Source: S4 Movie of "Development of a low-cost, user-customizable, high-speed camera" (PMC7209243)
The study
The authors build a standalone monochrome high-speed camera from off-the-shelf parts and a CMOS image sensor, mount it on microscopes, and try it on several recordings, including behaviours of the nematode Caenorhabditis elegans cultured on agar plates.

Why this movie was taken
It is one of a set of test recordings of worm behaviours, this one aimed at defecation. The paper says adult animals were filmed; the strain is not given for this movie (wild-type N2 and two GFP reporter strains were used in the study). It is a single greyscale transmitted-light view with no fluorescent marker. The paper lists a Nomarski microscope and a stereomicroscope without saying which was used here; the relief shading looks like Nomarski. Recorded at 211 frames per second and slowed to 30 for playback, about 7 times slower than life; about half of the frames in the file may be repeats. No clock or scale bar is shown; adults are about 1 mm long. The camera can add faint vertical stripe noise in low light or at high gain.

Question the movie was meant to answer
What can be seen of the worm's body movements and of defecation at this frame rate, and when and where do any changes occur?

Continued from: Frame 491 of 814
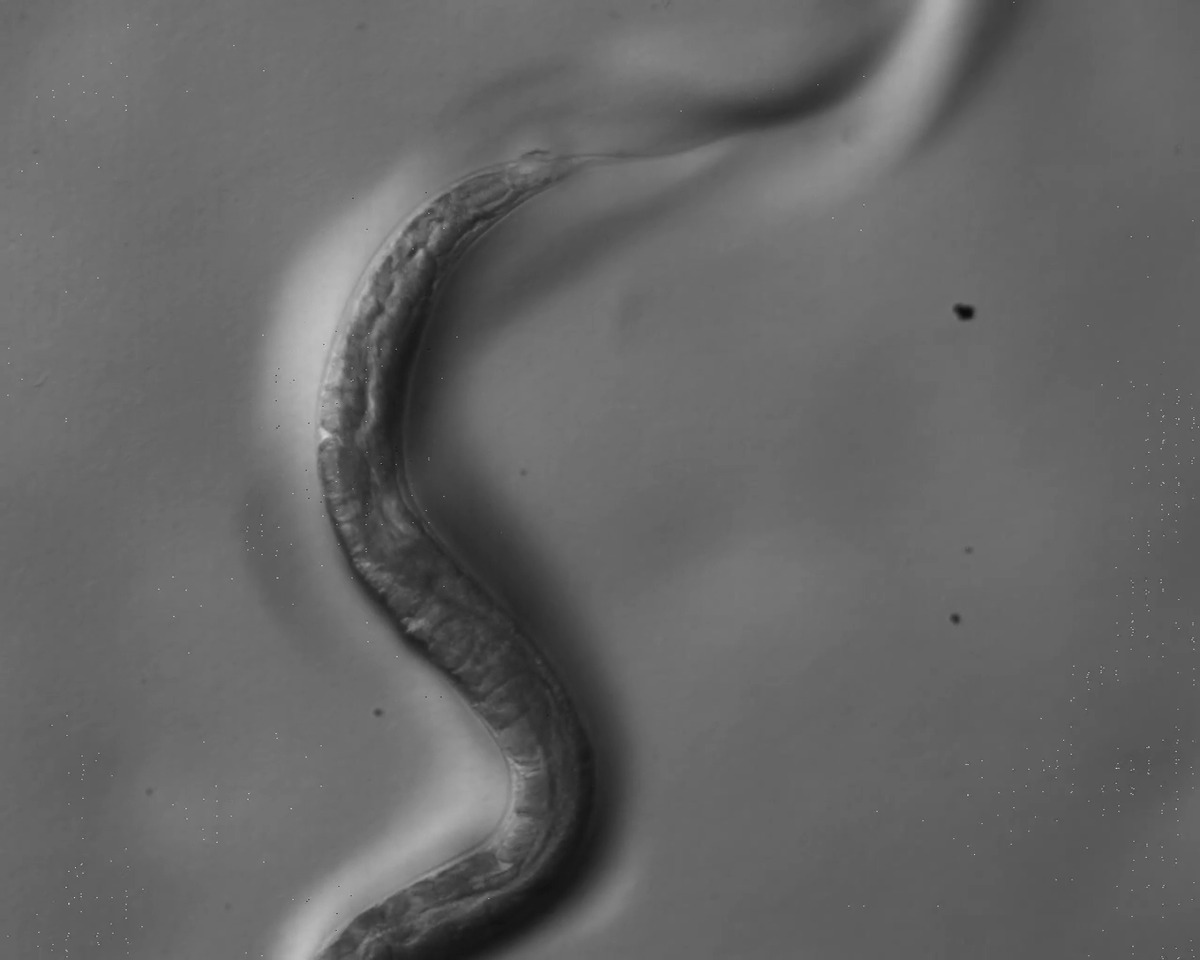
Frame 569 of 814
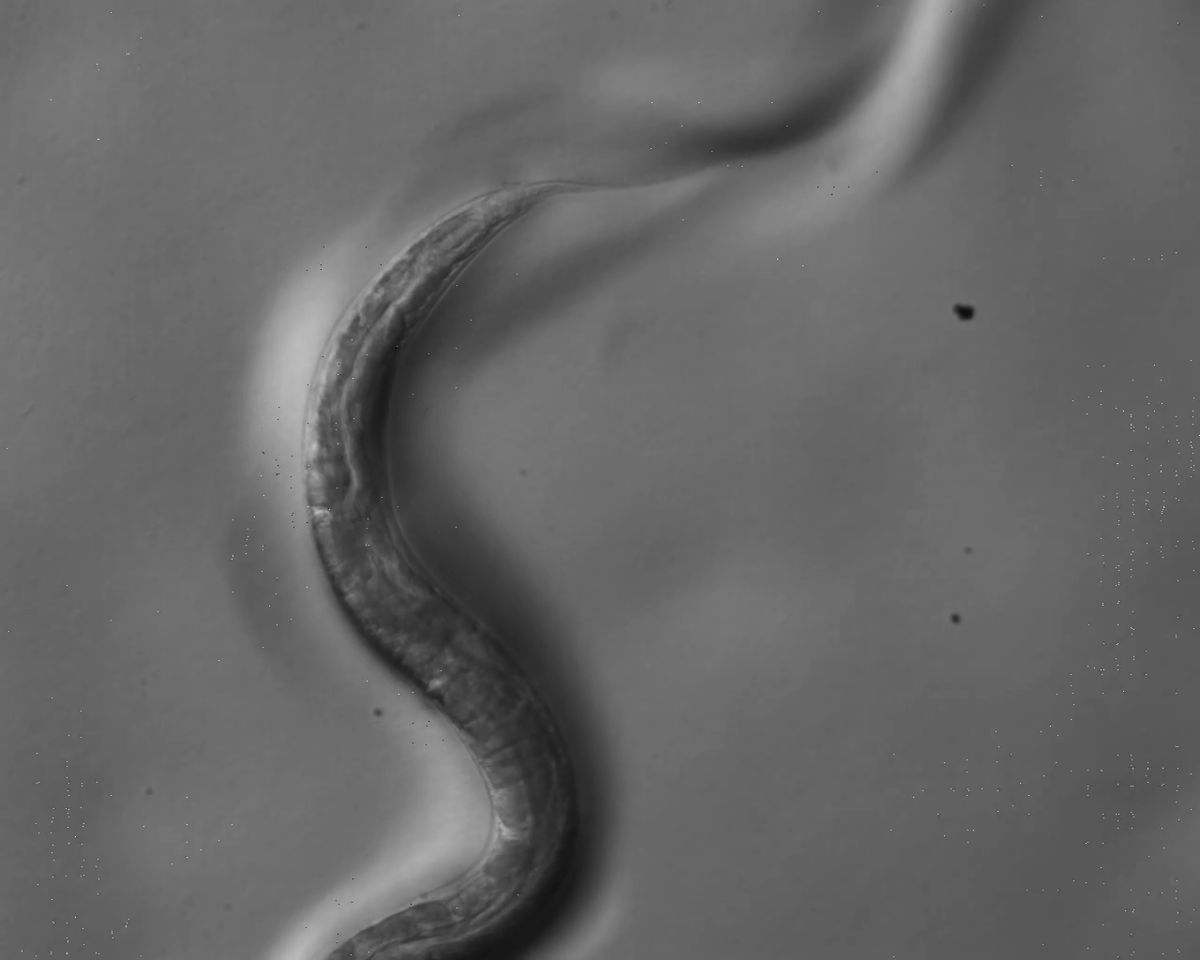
The worm completes its expulsion contraction and then lets the posterior body re-extend. The hump at the anus grows within a few hundredths of a second to about half a body width long and a fifth high, joined to the body by a short stalk at the anal opening. At the same time the tapered end of the intestine, until now a smooth spindle, crumples as if squeezed. The posterior body reaches its shortest, about 7% below its length before the squeeze, a few hundredths of a second later. The hump stays raised for about a tenth of a second and then sinks to a thin streak along the cuticle by the end of the interval.

The most likely reading is a droplet of gut fluid that leaves the anus and drains along the body surface, though everted anal lips that close again could look similar. Behind the gonad edge, the body then lengthens by nearly 10% in a quarter of a second, and the wrinkled boundary smooths; the distance from gonad edge to presumed vulva barely changes. The squeeze was therefore confined to the posterior body, as expected if enteric muscles had pulled there and then relaxed, with elastic cuticle and internal pressure restoring its length.

During re-extension the tail base stays almost in place on the agar while the front keeps crawling at a fairly even pace. Another nudge late in the interval moves worm and groove together by nearly half a body width.

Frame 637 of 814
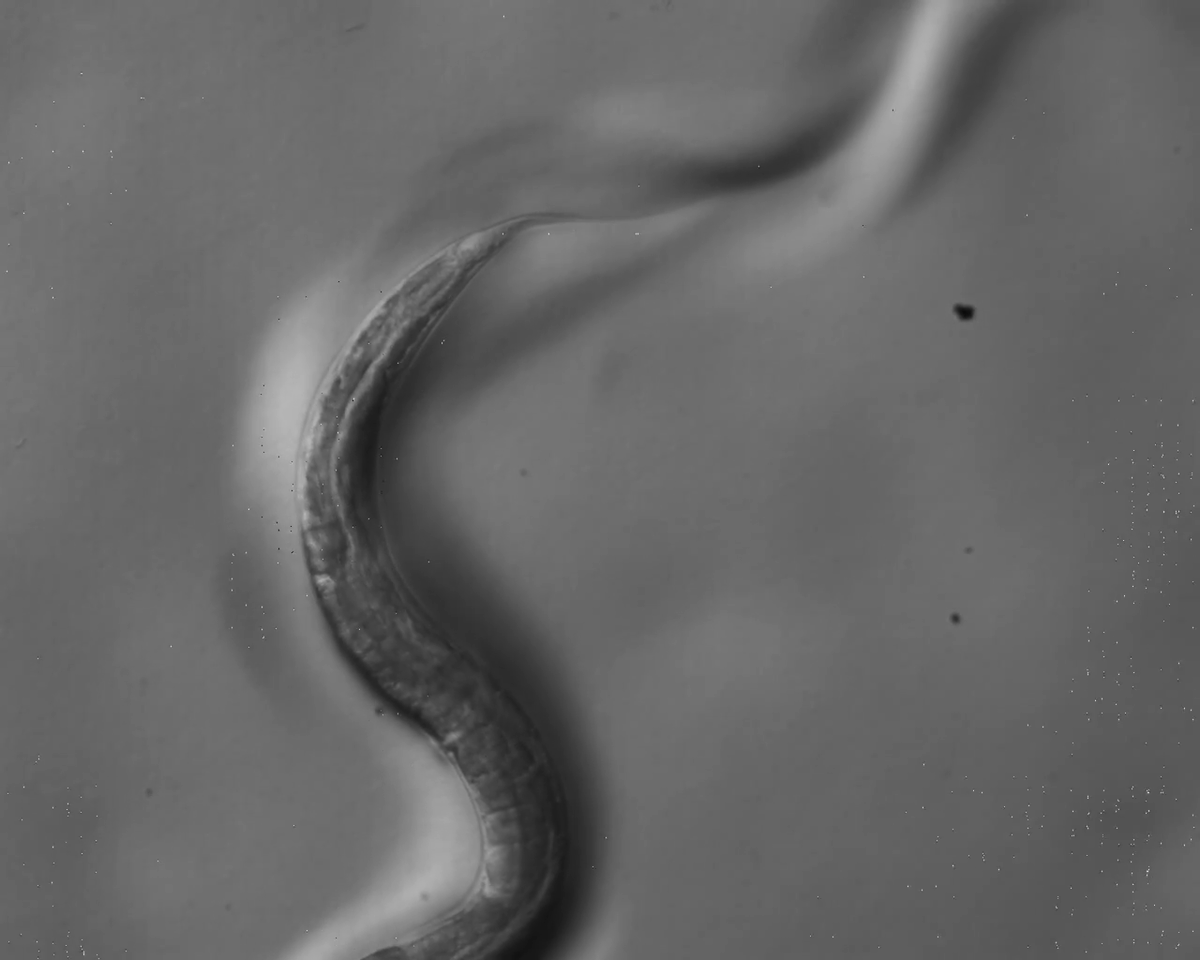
The worm has recovered from the expulsion squeeze and is crawling forward again along its whole posterior body, with no second squeeze. Measured against the groove, its gonad edge, presumed vulva and tail base each move headward by about a third of a body width. The posterior body therefore travels nearly as a unit, although it still lengthens by about 2% and the boundary beside the intestine smooths slightly, suggesting the last of the elastic recovery. The jumps at the start and near the end are mostly plate motion, because the groove moves too.

The presumed vulva now nears the reverse bend, whose concave side is ventral if that identification is right. Ventral body-wall muscles there are probably shortening as dorsal ones relax, while the dorsally contracted stretch behind follows the same curve.

The streak ahead of the tail whip fades early in the interval, before that site has moved away, and leaves no solid deposit on the agar. The anus has probably closed. If the hump was expelled fluid, it has spread into the moisture around the worm.

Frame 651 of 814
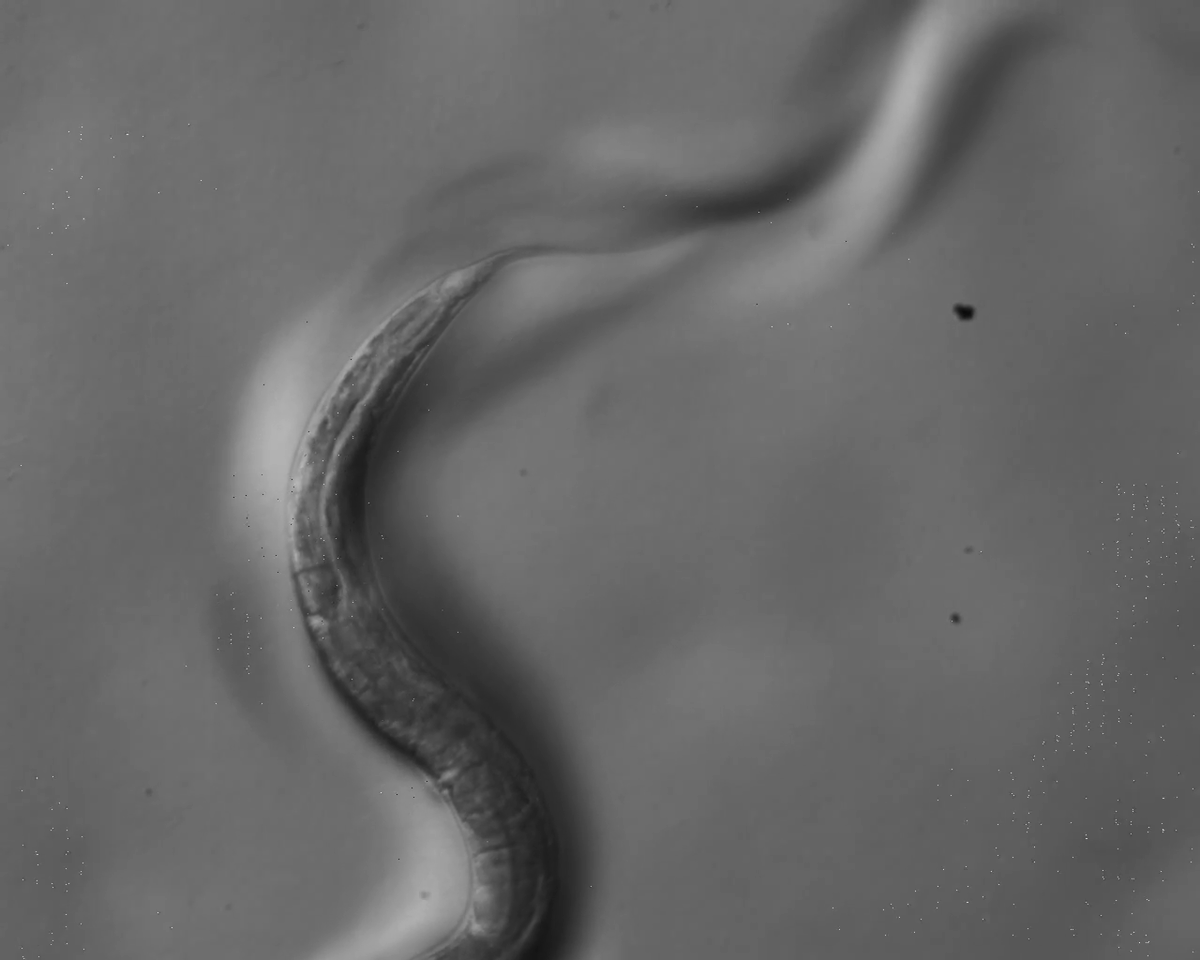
The worm shows little change of its own here. It is carried passively with its agar, apparently by a continuation of the nudge seen late in the last interval. Its tail base, presumed vulva and gonad edge shift in nearly the same direction by similar distances, roughly half a body width, and the groove behind moves almost as far. Its own muscles should instead slide it along the groove while leaving the groove in place.

Once the groove's shift is subtracted, the gonad edge and presumed vulva advance headward by about a tenth of a body width, and the tail base by about half that. That is compatible with continued slow forward crawling, but too small to show a new body wave or posterior lengthening in well under a tenth of a second of life.

The intestinal boundary keeps its gentle waviness, and the anal hump does not return. The enteric muscles therefore give no visible sign of a second squeeze, and no further expelled material appears.

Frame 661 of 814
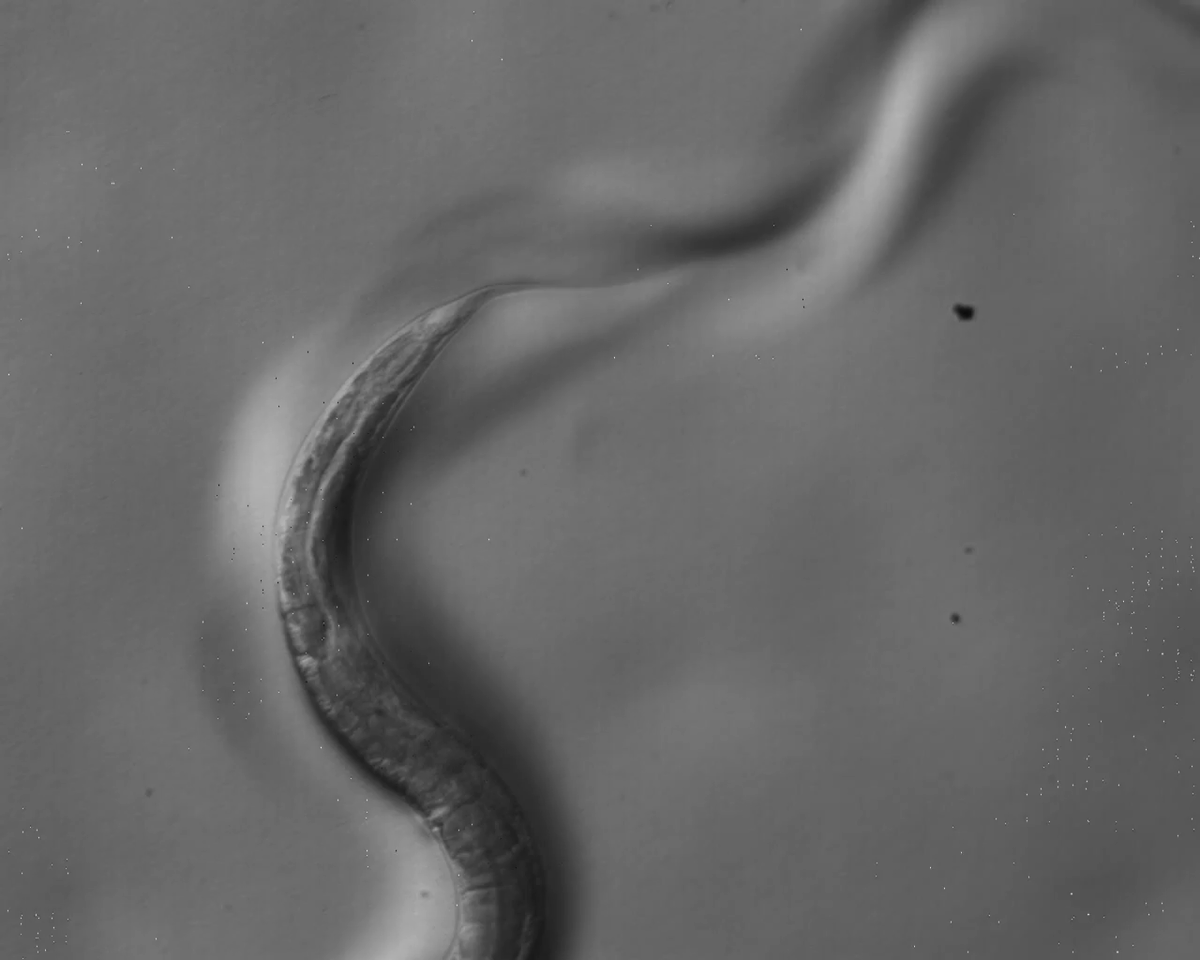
The worm is again carried mostly by its agar as the nudge continues, and its muscles contribute only a small forward advance. The groove behind the tail shifts by nearly half a body width, about as much as the tail base, at a fairly even pace through the interval. The gonad edge and presumed vulva go slightly farther, leaving a little under a tenth of a body width of headward progress after the groove's shift is subtracted. Slow crawling would give an advance of this size in a few hundredths of a second of real time.

The tail base gains slightly less on the groove, as in the last interval, but the difference is near the limit of what can be measured and the posterior body keeps its length. The bends keep their shape, the intestinal boundary keeps its gentle waviness, and no hump or expelled material appears at the presumed anus. Neither body-wall nor enteric muscles show a new contraction.

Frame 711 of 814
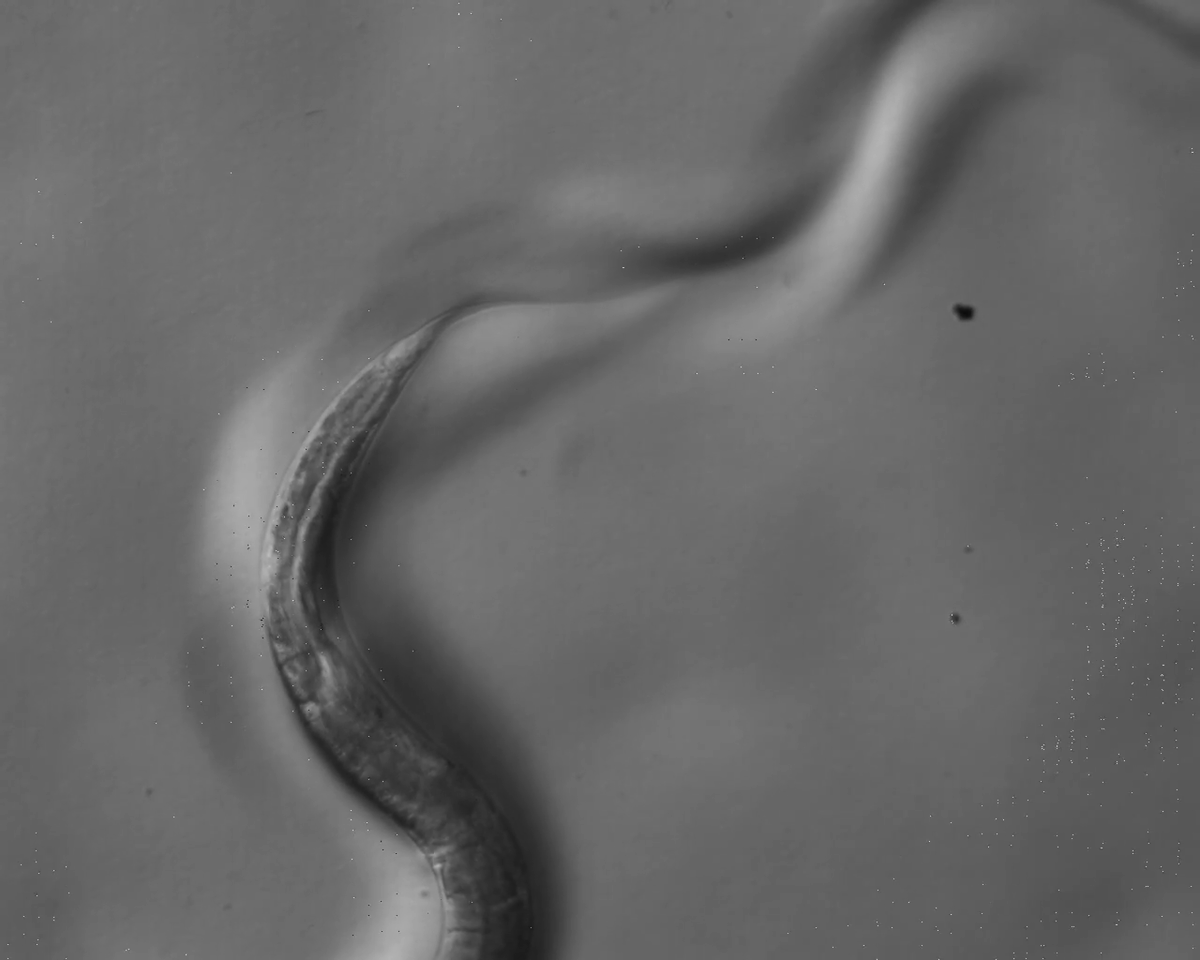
The worm has resumed measurable forward crawling. Relative to the groove, the gonad edge advances headward by roughly a third of a body width, and the tail base and presumed vulva by a little less. The early part of the motion is mostly the last of the nudge, since the agar shifts too. After that, the organs keep sliding around the deep bend, which barely moves on the agar. Dorsal muscles are therefore probably shortening in tissue as it enters the bend and relaxing as it leaves, with the tail whip following the track.

Beside the gonad edge, the intestinal boundary develops a brighter, more distinct streak as it passes through the bend. The intestine may be pressed or displaced there as body curvature changes, although a slight body roll or change of focus could also expose this edge.

Spacing between tail base and gonad edge changes very little, and no bump or gut contents appear at the presumed anus, so nothing suggests renewed posterior or enteric contraction.

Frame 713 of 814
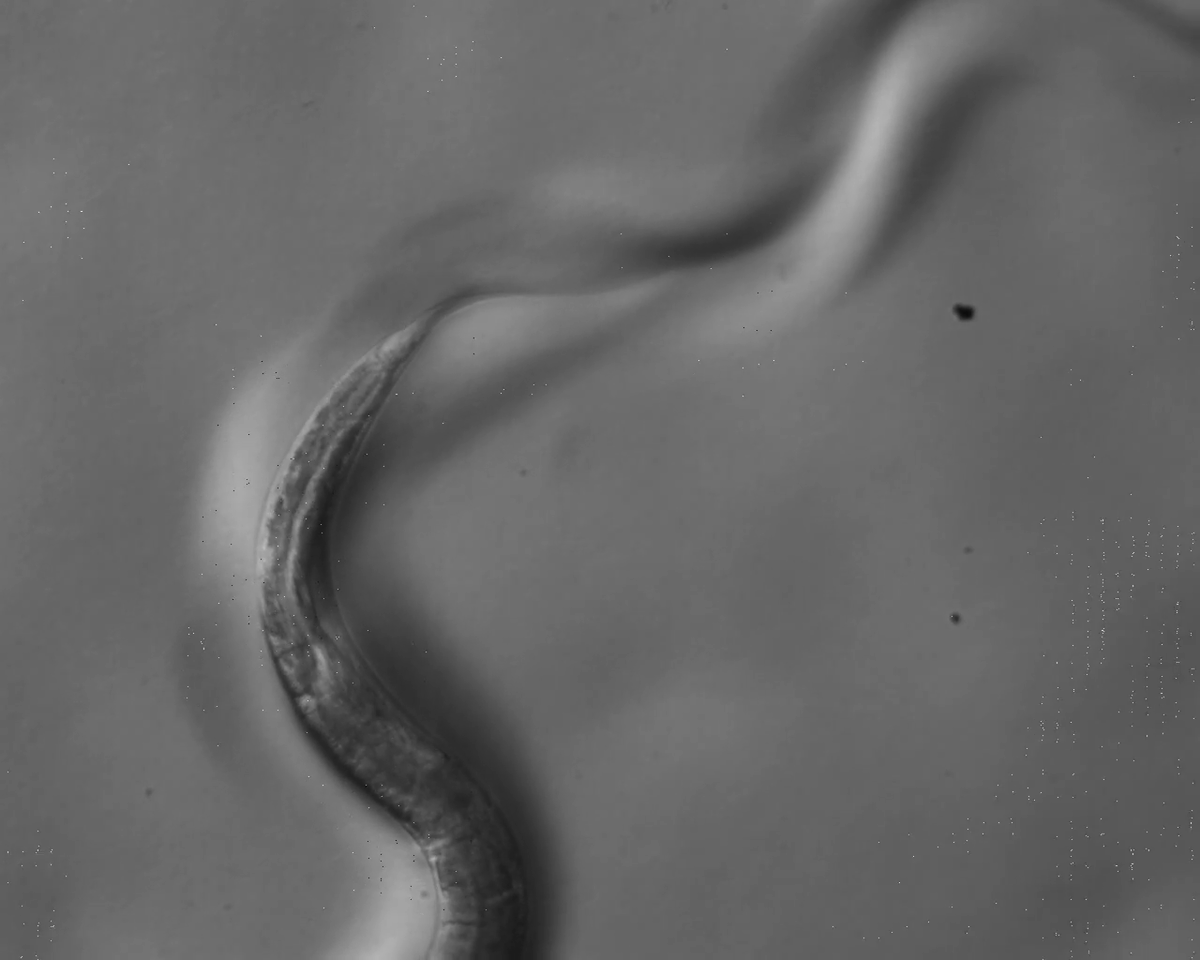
The worm makes no resolvable movement of its own here; it is carried with its agar by another nudge during this hundredth of a second of life. The tail base, presumed vulva and gonad edge all shift the same way by roughly a tenth of a body width, and the groove behind moves with them. Contracting body-wall muscles would instead draw the worm along its groove or change its curvature, yet the bends keep their shape and the tail whip keeps its place in the track.

Forward crawling may continue underneath, but at its recent pace it would advance the body too little to detect in this time. The brighter streak beside the gonad edge persists, so it was not a momentary flicker, though its cause remains open. Spacing along the posterior body looks unchanged and no hump or gut contents appear at the presumed anus, so there is no sign of renewed enteric contraction.

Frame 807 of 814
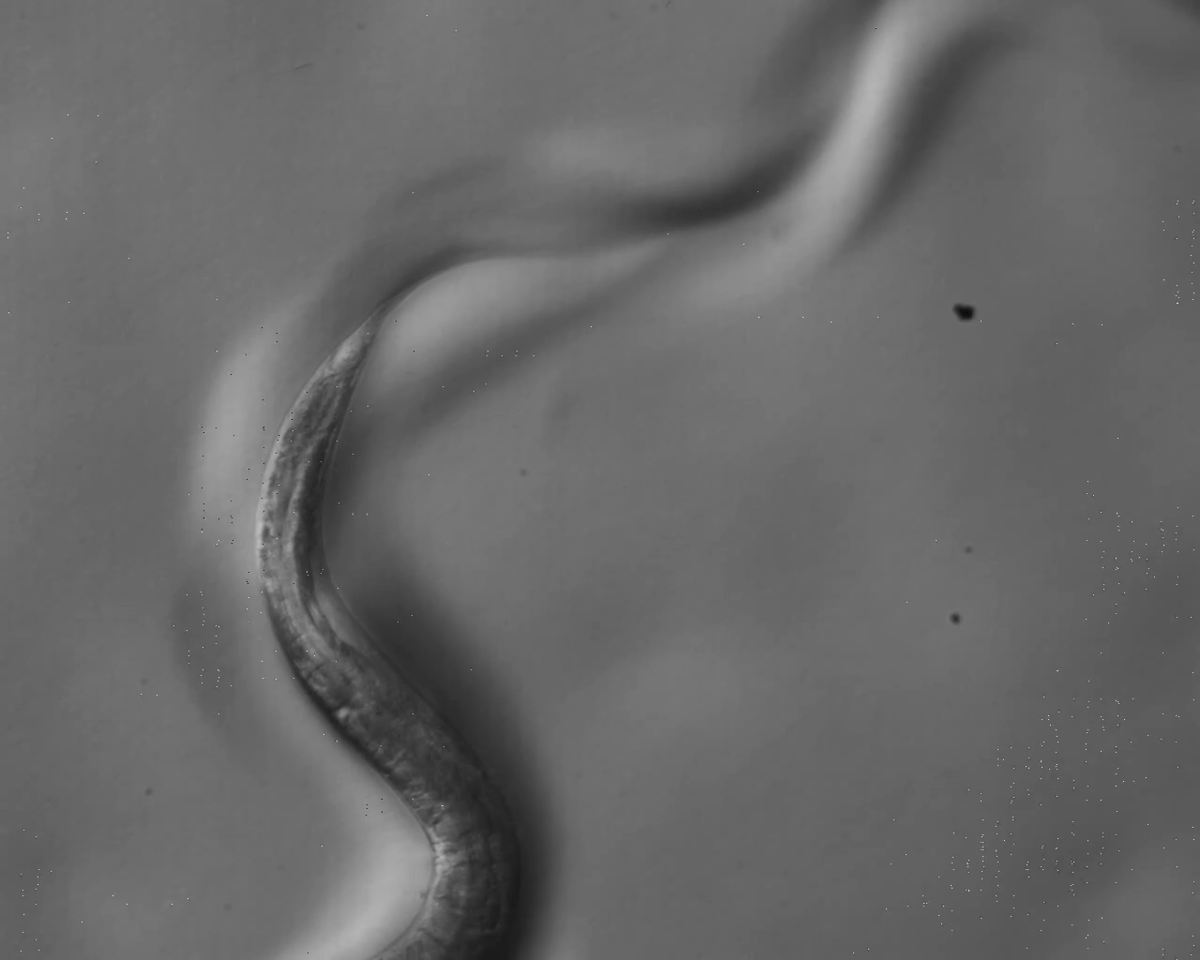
The worm keeps crawling forward for almost half a second of real time. After subtracting two agar nudges, one at each end of the interval, its tail base advances headward by about 0.8 of a body width, gradually rather than in a jerk. Tissue near the gonad edge goes nearly as far, and the posterior body changes length by no more than about 2%. Both bends stay nearly fixed against the groove while the organs slide through them and the tail whip withdraws along its own track. This again fits successive body-wall segments handing on the same pattern of dorsal and ventral contraction, with the agar resisting sideways slip.

The bright streak beside the gonad edge has become a longer band along the concave side of the deep bend. Its growth as tissue passes through suggests organs displaced by curvature, though a slight body roll or focus change could do the same.

The anal hump does not return, and no solid deposit appears in the track. The single squeeze and hump earlier therefore remain the only expulsion in the recording.

